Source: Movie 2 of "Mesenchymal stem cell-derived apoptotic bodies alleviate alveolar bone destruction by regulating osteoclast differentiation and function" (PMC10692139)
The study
The authors culture mouse bone marrow mesenchymal stem cells under low oxygen for 72 h so that they undergo apoptosis, collect the apoptotic bodies they release (vesicles of about 1 to 5 µm), and test how these interact with pre-osteoclasts, the precursors of bone-resorbing cells, which are also harvested from mouse bone cavities.

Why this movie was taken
It is the knockout half of a pair of live recordings. Here the apoptotic bodies come from stem cells of mice lacking DC-STAMP, a membrane protein known for its role in the fusion of osteoclast precursors. They are stained with the membrane dye PKH67 (green) and placed with pre-osteoclasts, which have no stated label and appear in the greyscale transmitted-light image. The companion movie uses apoptotic bodies from non-knockout stem cells, stained red with PKH26. Single panel, stated magnification 10x; frame interval, total duration and scale bar are not given.

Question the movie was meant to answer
How do pre-osteoclasts and apoptotic bodies lacking DC-STAMP behave towards each other over time, and are the apoptotic bodies taken up or not?

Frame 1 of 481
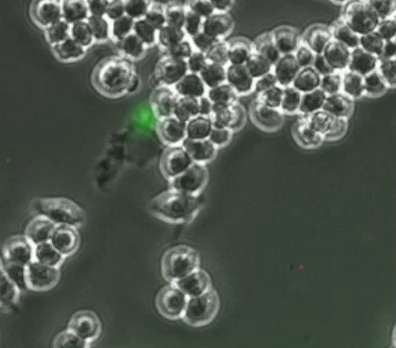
Pre-osteoclasts are mononuclear cells of the monocyte-macrophage lineage that can fuse into multinucleated, bone-resorbing osteoclasts, and like other phagocytes they can bind and engulf dying cells and their fragments. Normally, engulfment starts with recognition of "eat-me" signals such as phosphatidylserine, after which actin-driven membrane wraps the target and closes it into a phagosome. DC-STAMP is best known for its role in precursor fusion. Here it is missing from the stem cells that made the apoptotic bodies, so the test is whether the vesicle's own DC-STAMP matters for contact or uptake.

At the start, the pre-osteoclasts are mostly rounded and packed into cobblestone sheets and small islands. A few have flattened or drawn out into tapered shapes, which suggests they are adherent and able to move. No cell is obviously a large, fused osteoclast.

The PKH67-labelled material sits at the margin of the main cluster, close to its outermost cells and near a large solitary cell. Its blurred glow is nearly cell-sized, so it is probably a clump or a defocused body rather than one sharply resolved vesicle; the dark granular matter beside it may be debris. The material appears to be outside the cells, but one frame cannot separate proximity from attachment, and no uptake is evident yet.

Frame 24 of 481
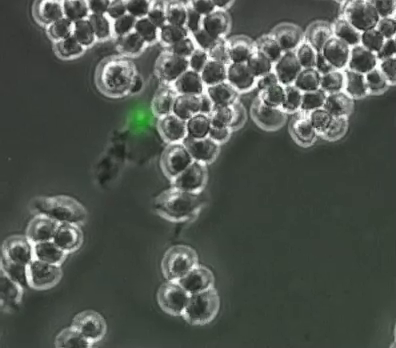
The pre-osteoclasts have not engulfed the main PKH67-labelled body, and the contact between them, if there was one, is not tightening. The body now sits slightly farther from the cluster's edge, a shift of about a quarter of a cell width, and it keeps its size and compact glow. A phagocyte that had bound its target firmly would be expected to hold it or draw a membrane cup around it; here the neighbouring cells stay rounded and send no visible protrusion toward it. That favours loose proximity over attachment, though drift in the medium could also account for so small a movement.

Within the sheet, a faint PKH67-like spot appears over one small, granular cell about midway through the interval. It is brightest when it first appears and has faded to about half by the end, when what remains may be only a compression trace. A labelled particle passing over the cell fits this better than binding or uptake, which should leave a stable spot. Elsewhere the pre-osteoclasts only jostle and adjust their shapes, with no fusion visible.

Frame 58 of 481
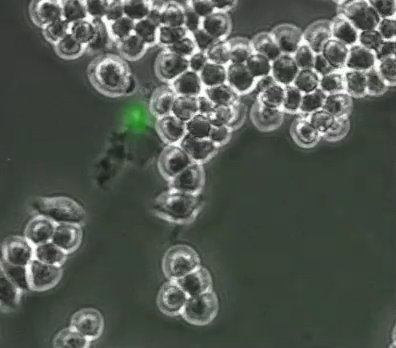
The pre-osteoclasts nearest the PKH67-labelled material are exploring their surroundings, but still not engulfing it. A thin, faint ruffle comes and goes at the cluster's edge, in the gap toward the large solitary cell, and is visible again at the end. This qualifies the earlier note: these cells can extend membrane close to the vesicle material, probably by actin-driven ruffling, yet no cup forms around it.

The labelled body wobbles slightly beside the same cells, without being steadily pulled in, and its glow stays compact. Passive movement, or tethering to the neighbouring dark material, explains this better than phagocytic traction.

The solitary cell loses some of its roundness and shifts a little farther from the body, carrying the dark blob on its flank with it. That blob is unlabelled, so it is no evidence of vesicle capture. The faint signal over the granular sheet cell is gone as soon as the interval begins and leaves no spot behind, so a labelled particle probably passed over that cell without being taken up. No fusion is visible.

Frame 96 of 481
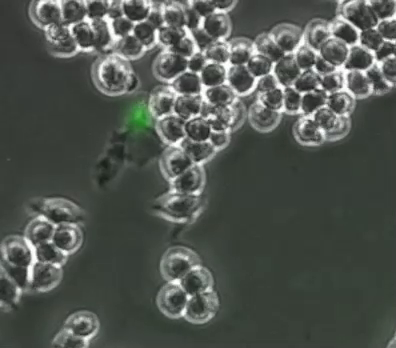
The pre-osteoclasts stay motile and keep remodelling their edges, but they still neither capture nor engulf the PKH67-labelled body. It shifts away from the sheet, back toward it and away again, ending only slightly closer to the margin, where its blurred glow nearly meets the outermost cells. That to-and-fro, without steady approach, fits loose jostling or weak tethering better than phagocytic pulling. No cup is visible, and no labelled spot separates off into a cell.

The tapered cell at the tip of the column keeps the thin, dark process that has pointed toward the four-cell island since the recording began. A process that neither grows nor retracts is more likely a retraction fibre or a strand of debris than an active extension, and it does not visibly join the two groups. The clearest activity is at the edge of the neighbouring sheet, where small cells shuffle past one another. The solitary cell rounds up again and shifts slightly back toward the sheet, its unlabelled flank blob now rimmed like a bleb or small attached fragment.

Since these cells can clearly move and reshape, general inactivity is a poor explanation for the lack of uptake so far. A failure of recognition or binding is possible, but this recording alone cannot attribute it to missing DC-STAMP.

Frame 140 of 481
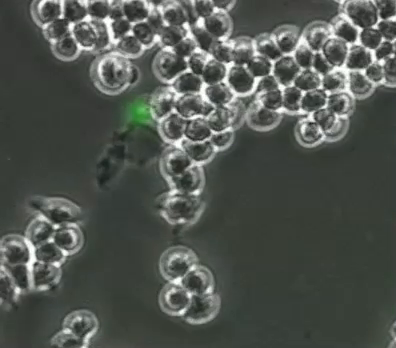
The outermost pre-osteoclast is probably probing the PKH67-labelled body with its membrane, but it still has not engulfed it. A faint, rounded protrusion, either a ruffle or a bleb, appears in the gap beside the solitary cell and persists for a while. As the protrusion becomes hard to separate from the glow, the body shifts up to the cell's edge, by about a third of a cell width. The neighbouring dark debris hardly moves, so drift of the whole field or a rigid tether to that debris now looks less likely. Brief adhesion followed by membrane retraction could pull the body this way, though a passive nudge is also possible. The glow remains a single body outside the cell outline, so contact is plausible but uptake is not shown.

The tapered cell at the column's tip keeps its shape for most of the interval, then draws in the broad lower margin on both sides, so that it narrows toward the base of its thin process. The process itself persists, which fits a cell reducing its spread area around a remaining attachment. The sheet cells keep shuffling, without visible fusion.

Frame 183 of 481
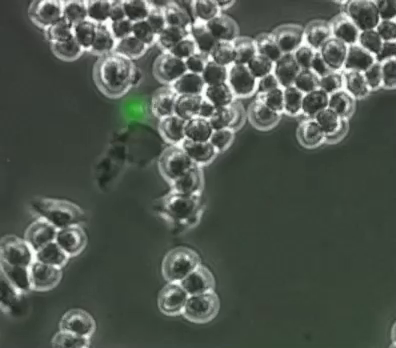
The outermost pre-osteoclast has not kept hold of the PKH67-labelled body. Early in the interval the body backs off slightly, then lifts away from the debris toward the solitary cell, about a quarter of a cell width in all, and mostly stays there. The rounded protrusion has gone, but faint curved lines remain in the narrow gap, probably a thin ruffle at the sheet cell's edge. If there was contact, it was brief and did not mature into a phagocytic cup. This favours weak, reversible adhesion or a passive nudge over firm receptor binding. A dim, rounded, cell-sized outline beside the debris, possibly a dead-cell ghost, does not move with the body, so it is not a firm anchor.

The solitary cell edges toward the sheet and elongates slightly without capturing the label. In the four-cell island, one cell stretches to a point, then rounds up; at the column's tip, the narrowed cell draws its lower margin into a deeper wedge with a ragged edge, which is probably actin-rich. Such reversible shape changes show the cells remain active. No distinct labelled spot or fusion appears within the sheet.

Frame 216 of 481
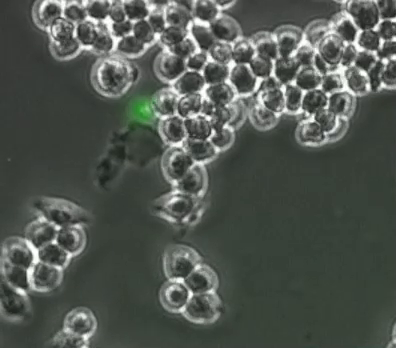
The outermost pre-osteoclast reaches the PKH67-labelled body with a thin membrane fringe, and the two come together again, still without engulfment. Early in the interval a pale, granular projection, probably a ruffle, crosses the narrow gap from the cell's rim to the label. In the next recorded images the body sits about a quarter of a cell width closer to the sheet, and it ends about a third closer, with the fringe overlapping its near side. The neighbouring debris barely moves, so drift of the whole field is unlikely. Bridging followed by approach fits adhesive membrane pulling the body in, though a passive nudge is still possible. Contact is therefore likely here, yet the fringe stays on one side: no cup closes, and the brightest label stays outside the cell outline.

Elsewhere, the pre-osteoclasts keep remodelling. A round cell at the sheet's lower margin flattens and stretches, then partly rounds up. In the four-cell island, one cell draws out toward the column tip and another roughens its edge, probably through actin-driven spreading. The solitary cell becomes briefly angular, then rounds up without approaching the label. No fusion is visible.

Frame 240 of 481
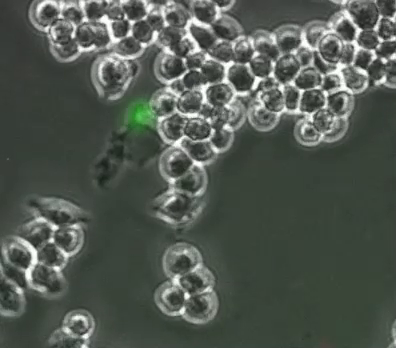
The outermost pre-osteoclast and the PKH67-labelled body stay side by side, and staying close still does not lead to engulfment. The body settles toward the dark debris by about a quarter of a cell width, keeping close to the cell's rim. Late in the interval the cell's granular fringe overlaps the label's near side again, probably as a ruffle, but it does not spread around the far side or close over it, and no label appears inside the cell. Renewed membrane contact without a cup fits weak adhesion that fails to trigger full engulfment, but the fringe could simply lie above or below the body.

The solitary cell becomes polarised late in the interval, drawing out from a round shape into a teardrop. Its tip points into open space beside the label rather than directly at it, so this looks like exploratory spreading, not capture.

In the four-cell island, the previously drawn-out cell rounds up while the round one loses its circular outline, again showing reversible remodelling. Two small cells in the upper sheet press together until their boundary is hard to see; crowding or overlap explains this as well as fusion would.

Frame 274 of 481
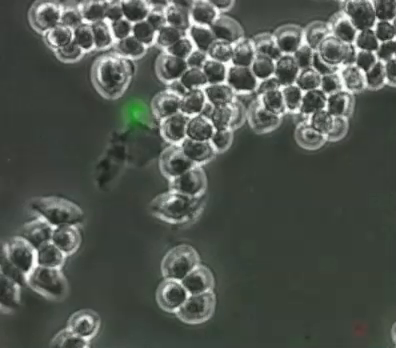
The outermost pre-osteoclast again fails to hold the PKH67-labelled body. Over the first half of the interval the body eases away by about a fifth of a cell width and then stays there, reopening a narrow gap from the cell's rim. The association was therefore reversible, and no cup or internalised spot appears. The neighbouring debris stays put, so a loose tether or weak adhesion letting go remains plausible, though passive movement could do the same.

The solitary cell sharpens its teardrop tip and then partly blunts it, with no advance onto the label. The cell at the column's tip withdraws its lower point late in the interval and smooths into a lens shape, while a round cell at the sheet's lower margin flattens and becomes angular. These opposite changes suggest local protrusion and retraction rather than a general decline.

In the upper sheet, the small cells that had seemed to merge again show a clear boundary, favouring crowding or overlap over fusion.

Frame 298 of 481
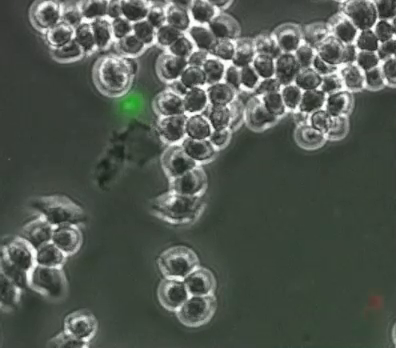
The PKH67-labelled body has shifted from the debris to the solitary pre-osteoclast, which may be touching it but has not engulfed it. Early in the interval, as that cell pulls in its teardrop tip and rounds up, the body moves toward it by roughly 0.4 of a cell width, then stays with its glow meeting the cell's lower rim. Retraction of weakly attached membrane could have drawn it there, though passive movement would look the same. A gap now separates the body from the stationary debris, so a short, firm tether between them is unlikely. No cup forms and no label enters the cell.

Meanwhile the second cell along the sheet's margin puts out a small granular fringe, probably ruffles or blebs, onto the edge of the debris the label has left. These cells can therefore extend membrane to nearby material.

Within the sheet, a broad dark profile develops a bright cleft late on and resolves into two narrower cells. Two abutting cells may be separating; division is possible, but no clear mitotic rounding precedes it. The column-tip cell becomes angular again, so edge remodelling continues.

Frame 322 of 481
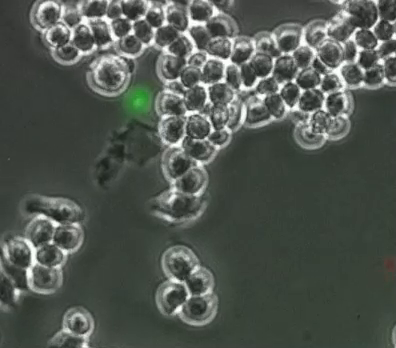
The solitary pre-osteoclast has not kept hold of the PKH67-labelled body. From about midway, the cell broadens and shifts away from the body while the body moves back toward the sheet, by about a third of a cell width. It ends between the two, its glow close to the outermost sheet cell. Separation in opposite directions argues against firm receptor binding, and no cup or internal label forms.

A faint particle in the open medium, which fluoresces outside the PKH67 channel and so is probably not one of these apoptotic bodies, drifts by more than one and a half cell widths. By comparison the PKH67 body stays local, so it is probably restrained by weak adhesion or by confinement between cells, though the two may sit at different heights.

The pre-osteoclasts keep remodelling. In the island nearest the debris, the spread upper cell narrows into a rod and an angular lower cell rounds up. At the main sheet's lower margin, a rounded cell flattens and a bright cleft opens beside it, suggesting a loosened contact. No fusion is evident.

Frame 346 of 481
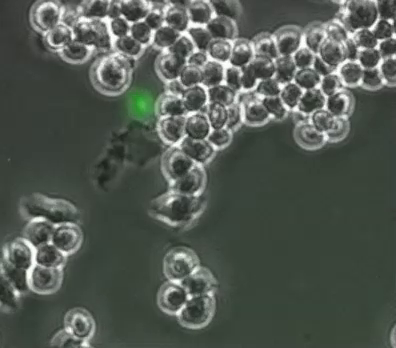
The PKH67-labelled body stays trapped or loosely held in the niche between the solitary cell, the sheet and the debris, and still no pre-osteoclast engulfs it. It settles back toward the debris by about a fifth of a cell width and comes only marginally closer to the outermost sheet cell, its glow staying compact and outside the cell outlines, with no cup forming. Meanwhile the drifting particle leaves the field in the first half of the interval, so the body's stability still points to local restraint, if both lie at similar heights. The solitary cell becomes smoother and rounder without reaching for the label.

The cells remain active. In the four-cell island, the top cell briefly flattens, then rounds up, while its right-hand neighbour draws out a ragged, pointed margin, probably by actin-driven protrusion. Near the sheet's upper outer end, two neighbours press into one broad granular profile and stay that way. Fusion is possible, but earlier apparent mergers reopened, so overlap is the safer reading.

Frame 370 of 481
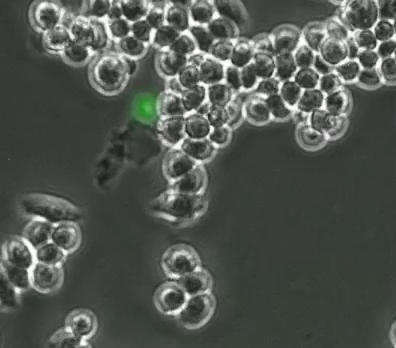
The outermost sheet pre-osteoclast and the PKH67-labelled body have closed the narrow gap between them, still without engulfment. The body eases toward the cell by roughly a fifth of a cell width until its glow meets the rim, while the solitary cell and the debris barely move. This repeated return to the same cell fits weak, reversible adhesion or confinement in the niche. No cup forms and no labelled spot appears inside the cell.

The two neighbours near the sheet's upper outer end separate again into a round cell and a crescent beside it, so their apparent merger was overlap or close contact rather than lasting fusion. In the main sheet, a broad dark profile similarly resolves into two cells.

In the four-cell island, the right-hand cell withdraws its ragged margin and rounds up, while the rod-like cell nearest the debris smooths into a spindle. The pre-osteoclasts therefore still remodel their edges, probably through actin, without directing that activity into uptake.

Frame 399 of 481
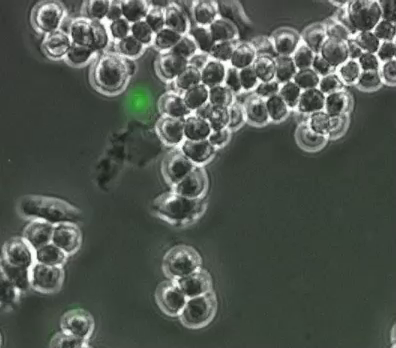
The outermost sheet pre-osteoclast has lost its close contact with the PKH67-labelled body once more. The body moves off early, reopening a gap, stays there for most of the interval, then takes a late step toward the solitary cell, about half a cell width in all. Neither cell forms a cup. At the edge of the next sheet cell down, a granular fringe, probably ruffles or blebs, comes right up to the label's lower margin early on and then spreads as fine streaks across the neighbouring debris. This cell is extending membrane toward material beside it, but the fringe neither wraps nor holds the labelled body. Repeated contact and release still fits weak adhesion or passive confinement better than firm phagocytic binding.

Late on, faint PKH67-like signal appears beside the small cell pair at the field's edge, first next to the cells and then at their rims. Another labelled particle drifting past out of focus is likelier than binding, and no internal spot forms.

Within the sheet, two neighbours briefly appear joined and then separate, while another cell rounds up with a sharp rim; rounding can precede division or reflect loosened adhesion.

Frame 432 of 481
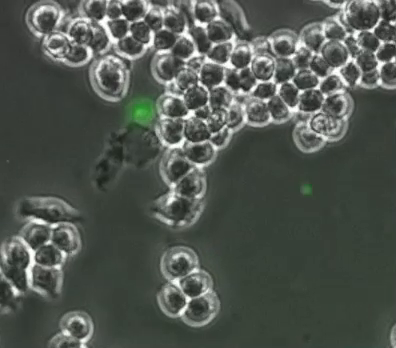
A second, small PKH67-labelled particle reaches the pre-osteoclasts and passes them without being captured. It appears in the medium near the small cell pair, meets the rim of the four-cell island, crosses over it and leaves into open space on the far side. This supports reading the earlier signal at the cell pair as passing label. Its steps vary between about one and two and a half cell widths both over the island and in open medium, so the cells do not detectably slow it, and no labelled spot stays behind. It is blurred before the island and sharpest just beyond it, so it is probably carried by flow at a changing height, perhaps above the cells. The pass is therefore weak evidence of failed binding.

The large body remains in its niche. The solitary cell stretches into a taper alongside it by mid-interval, yet the body then slips nearly half a cell width toward the debris and outermost sheet cell, ending near that cell's rim. The granular fringe on the next sheet cell persists, likely as ruffles, but reaches onto the debris and does not wrap the label. No cup, internalised label or fusion is evident.

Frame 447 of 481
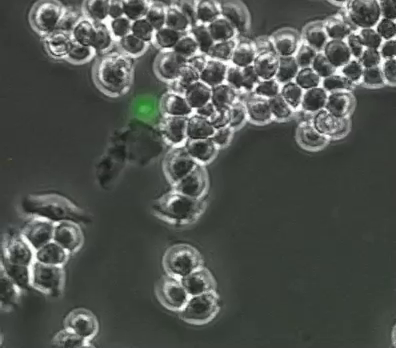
The second PKH67-labelled particle leaves without being captured. It crosses open medium in steps of about one and a half to two cell widths and goes out past the edge of the field. Such travel fits passive carriage by flow, so the particle probably never settled long enough to test uptake.

The large labelled body keeps its place between the solitary cell, outermost sheet cell and debris. The solitary cell pulls in its taper, and a small, dark, unlabelled knob grows at its lower corner beside the label, then is gone by the end as the cell rounds up. This may be a brief bleb or membrane probe, or a particle passing the cell's edge. No cup forms and the body is not drawn along, so any adhesion was too weak to pull it.

At the sheet's upper margin, a flattened, tapered cell rounds up, probably by loosening its adhesion. In the four-cell island, one cell broadens its rim while its neighbour roughens its edge. The precursors remain active, with no fusion evident.

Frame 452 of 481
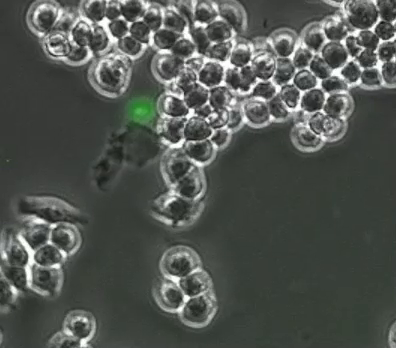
The pre-osteoclasts still neither draw in nor engulf the PKH67-labelled body, which keeps its position between the solitary cell, the outermost sheet cell and the debris. Cells, debris and body all shift together by a small amount, so this is field movement rather than traction on the label. A narrow gap remains at the sheet cell's rim, and no cup or internal labelled spot is visible.

The cells' shapes do change, all in a single recorded step, so their speed cannot be judged. The solitary cell broadens and becomes angular again, without wrapping the body. At the main sheet's lower margin, one cell rounds up with a sharper rim, probably by loosening its contacts, and a flattened cell deeper in the sheet also becomes more domed. In the four-cell island, the cell with the roughened edge smooths out, consistent with transient ruffling or blebbing. Cell boundaries remain distinct, with no fusion evident.

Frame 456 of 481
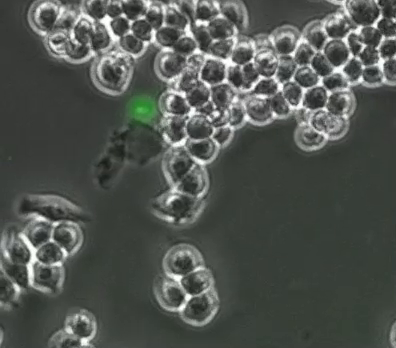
The pre-osteoclasts still do not engulf the PKH67-labelled body. Only one new recorded image falls in this interval, so the changes come together and their speed cannot be judged. Cells, debris and body shift together by a small fraction of a cell width. The body keeps almost the same place between its neighbours, so this is again mainly field movement rather than traction. The gap at the outermost sheet cell's rim persists, and no cup or internal spot appears.

In the same step, the cell at the main sheet's lower margin that had rounded up loses its sharp rim and broadens, probably re-spreading against its neighbours. This makes rounding ahead of division less likely than a reversible change in adhesion. Deeper in the sheet, two cells that had shared one dark, lobed profile are parted by a bright cleft, which again favours close contact over fusion. The solitary cell draws in slightly toward a blunt lower tip near the label, too small a change to count as reaching for it.

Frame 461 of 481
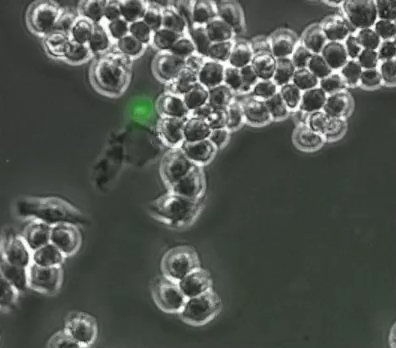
The outermost sheet pre-osteoclast and the PKH67-labelled body sit slightly closer together, but still without engulfment. Once the small shift shared by cells and debris is discounted, the gap narrows by less than a tenth of a cell width, mostly because the cell's rim comes nearer. This could be slight spreading or passive jostling, and the compact glow stays outside the cell with no cup around it.

Membrane activity is clearer away from the label. In the four-cell island, the lower right-hand cell spreads into open space with a ragged rim, and the column-tip cell draws its side point out into a thinner, longer taper, both probably by actin-driven protrusion. Just above that tip, the bright boundary between two column cells becomes fainter. Since earlier apparent mergers reopened, flattening or overlap is a safer reading than fusion. The precursors can still extend membrane, but do not visibly direct it around this body.

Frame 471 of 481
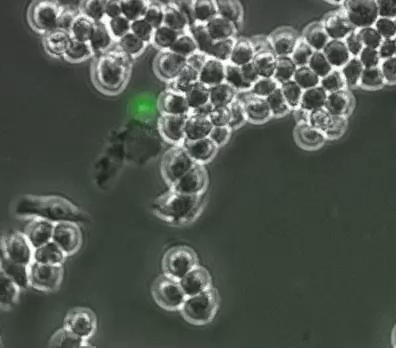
The pre-osteoclasts withdraw several of their recent protrusions, and the PKH67-labelled body stays outside them. The ragged rim of the four-cell island's lower right cell pulls in to a smooth outline, the column-tip cell shortens its taper, and the solitary cell loses its blunt lower tip and becomes a smooth oval. This fits reversible, probably actin-driven ruffling in which protrusions that gain no firm adhesion retract. The exception is the sheet cell beside the debris, where faint granular material still lies between its rim, the debris and the label's lower margin, so membrane may still reach close to the body there without wrapping it.

Just above the column tip, the boundary that had faded returns as a sharp diagonal line between the two cells, so they had flattened or overlapped rather than fused.

Allowing for a small shared field shift, the labelled body moves toward the outermost sheet cell by about a tenth of a cell width, leaving its glow almost at the rim. No cup or internal spot forms, so it is still only close association, by weak adhesion or confinement.

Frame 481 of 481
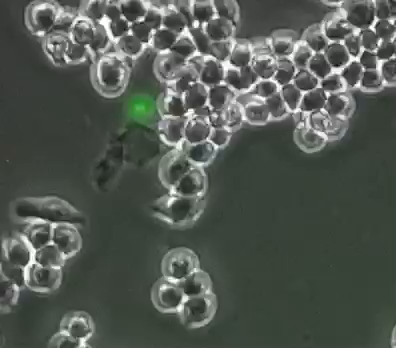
The pre-osteoclasts end the recording with the PKH67-labelled body still outside them. Once the small shift shared by cells and debris is discounted, the body keeps its place, with its glow beside the outermost sheet cell's rim. No cup forms and no labelled spot appears within that cell or the solitary one. The column-tip cell redraws its side process into a sharper point, and the lower right cell of the four-cell island rounds further, so edges are still remodelling. Compression softens the last frame, so its blurred boundaries are not evidence of fusion.

Over the whole movie, motile cells repeatedly came close to this body and separated without engulfing it, which fits weak adhesion or confinement without productive phagocytosis. That is consistent with DC-STAMP on the vesicle helping recognition or uptake, but one large, blurred body that may be a clump is a limited test. Attributing the failure to DC-STAMP requires the non-knockout companion and more vesicles.

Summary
Pre-osteoclasts can use actin-driven membrane movement to spread, migrate and engulf targets, and can fuse into osteoclasts. Engulfment requires recognition, firm binding and closure of a membrane cup. Here, the cells stayed active from frame 1 to 481. They shuffled within sheets, rounded up, re-spread, and extended and withdrew processes, yet none visibly engulfed the main PKH67-labelled body.

That body stayed in a niche between a solitary cell, the outermost sheet cell and dark debris, wandering over about one cell width. It came up to the sheet cell by frame 140, possibly as the cell probed it, and separated by 183. Around frame 189 a granular fringe from the sheet cell bridged the gap; the body returned and the fringe overlapped its near side, again at about 232–237, before they separated by 274. It neared the solitary cell by 298, moved back toward the sheet by 322, and approached the sheet cell again by 370. It ended outside both cells at 481. A second labelled particle passed through between frames 396 and 444 without being captured. Apparent cell mergers reopened, so no lasting fusion was seen. The 481 frames hold about 100 recorded images, but real times cannot be given because their interval is unknown.

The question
The movie answers partly. Pre-osteoclasts and the main DC-STAMP-deficient body repeatedly came close and separated, without visible uptake. Frames 140, 183, 189–216, 274, 298 and 322 show the approaches and releases; frame 481 shows the body still outside. This fits weak, reversible adhesion or confinement, without a closed phagocytic cup.

In the companion movie, a PKH26-labelled body from non-knockout stem cells also passes over one group of cells without staying (about frames 97–121), but then lodges at a cell junction by about 157 and stays within roughly a third of a cell width to the end. The contrast between retention and wandering supports the authors' reading that the knockout bodies fail to be engulfed, although lodging at a junction does not by itself prove internalisation.

The evidence is limited to about one settled body in each movie, with different dyes. The knockout body is large and blurred, possibly a clump too big or defocused to represent 1–5 µm vesicles; the second particle only passed by. Lipophilic dyes such as PKH67 can also label proteins and lipoproteins (PMC5699187), so the label alone does not prove a vesicle. Tiny or out-of-plane uptake could be missed. The result is consistent with vesicle DC-STAMP supporting binding or uptake, but cannot show that its absence caused the failure; many more vesicles are needed.

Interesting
1. The main body stayed local while other particles drifted past: one outside the PKH67 channel (about frames 271–329) and one PKH67-labelled (396–444). It may be held by weak adhesion, or merely confined at a different height. Confidence that it is restrained is moderate; the mechanism is unknown. Confocal z-stacks, controlled flow and annexin V masking of phosphatidylserine could distinguish these.

2. Neighbouring pre-osteoclasts appeared to merge, then regained boundaries (frames 240–274, 346–370 and 461–471). This probably reflects reversible contact or overlap; I am fairly confident it was not lasting fusion. Two-colour cytoplasmic labels with a membrane reporter would show whether contents ever mix, with and without RANKL.

3. Sheet cells did extend membrane to the label and to the debris, yet no cup followed. A granular fringe bridged to the body at about frame 189, and the next cell's fringe came and went over the debris from about 280 to the end. If this is real contact, the failure may lie after first touch, in firm binding or cup closure. Confidence in the fringe is moderate, but low that it touches the body at the same height. An actin reporter with a pH-sensitive dye on both kinds of apoptotic body would show where the sequence stops.

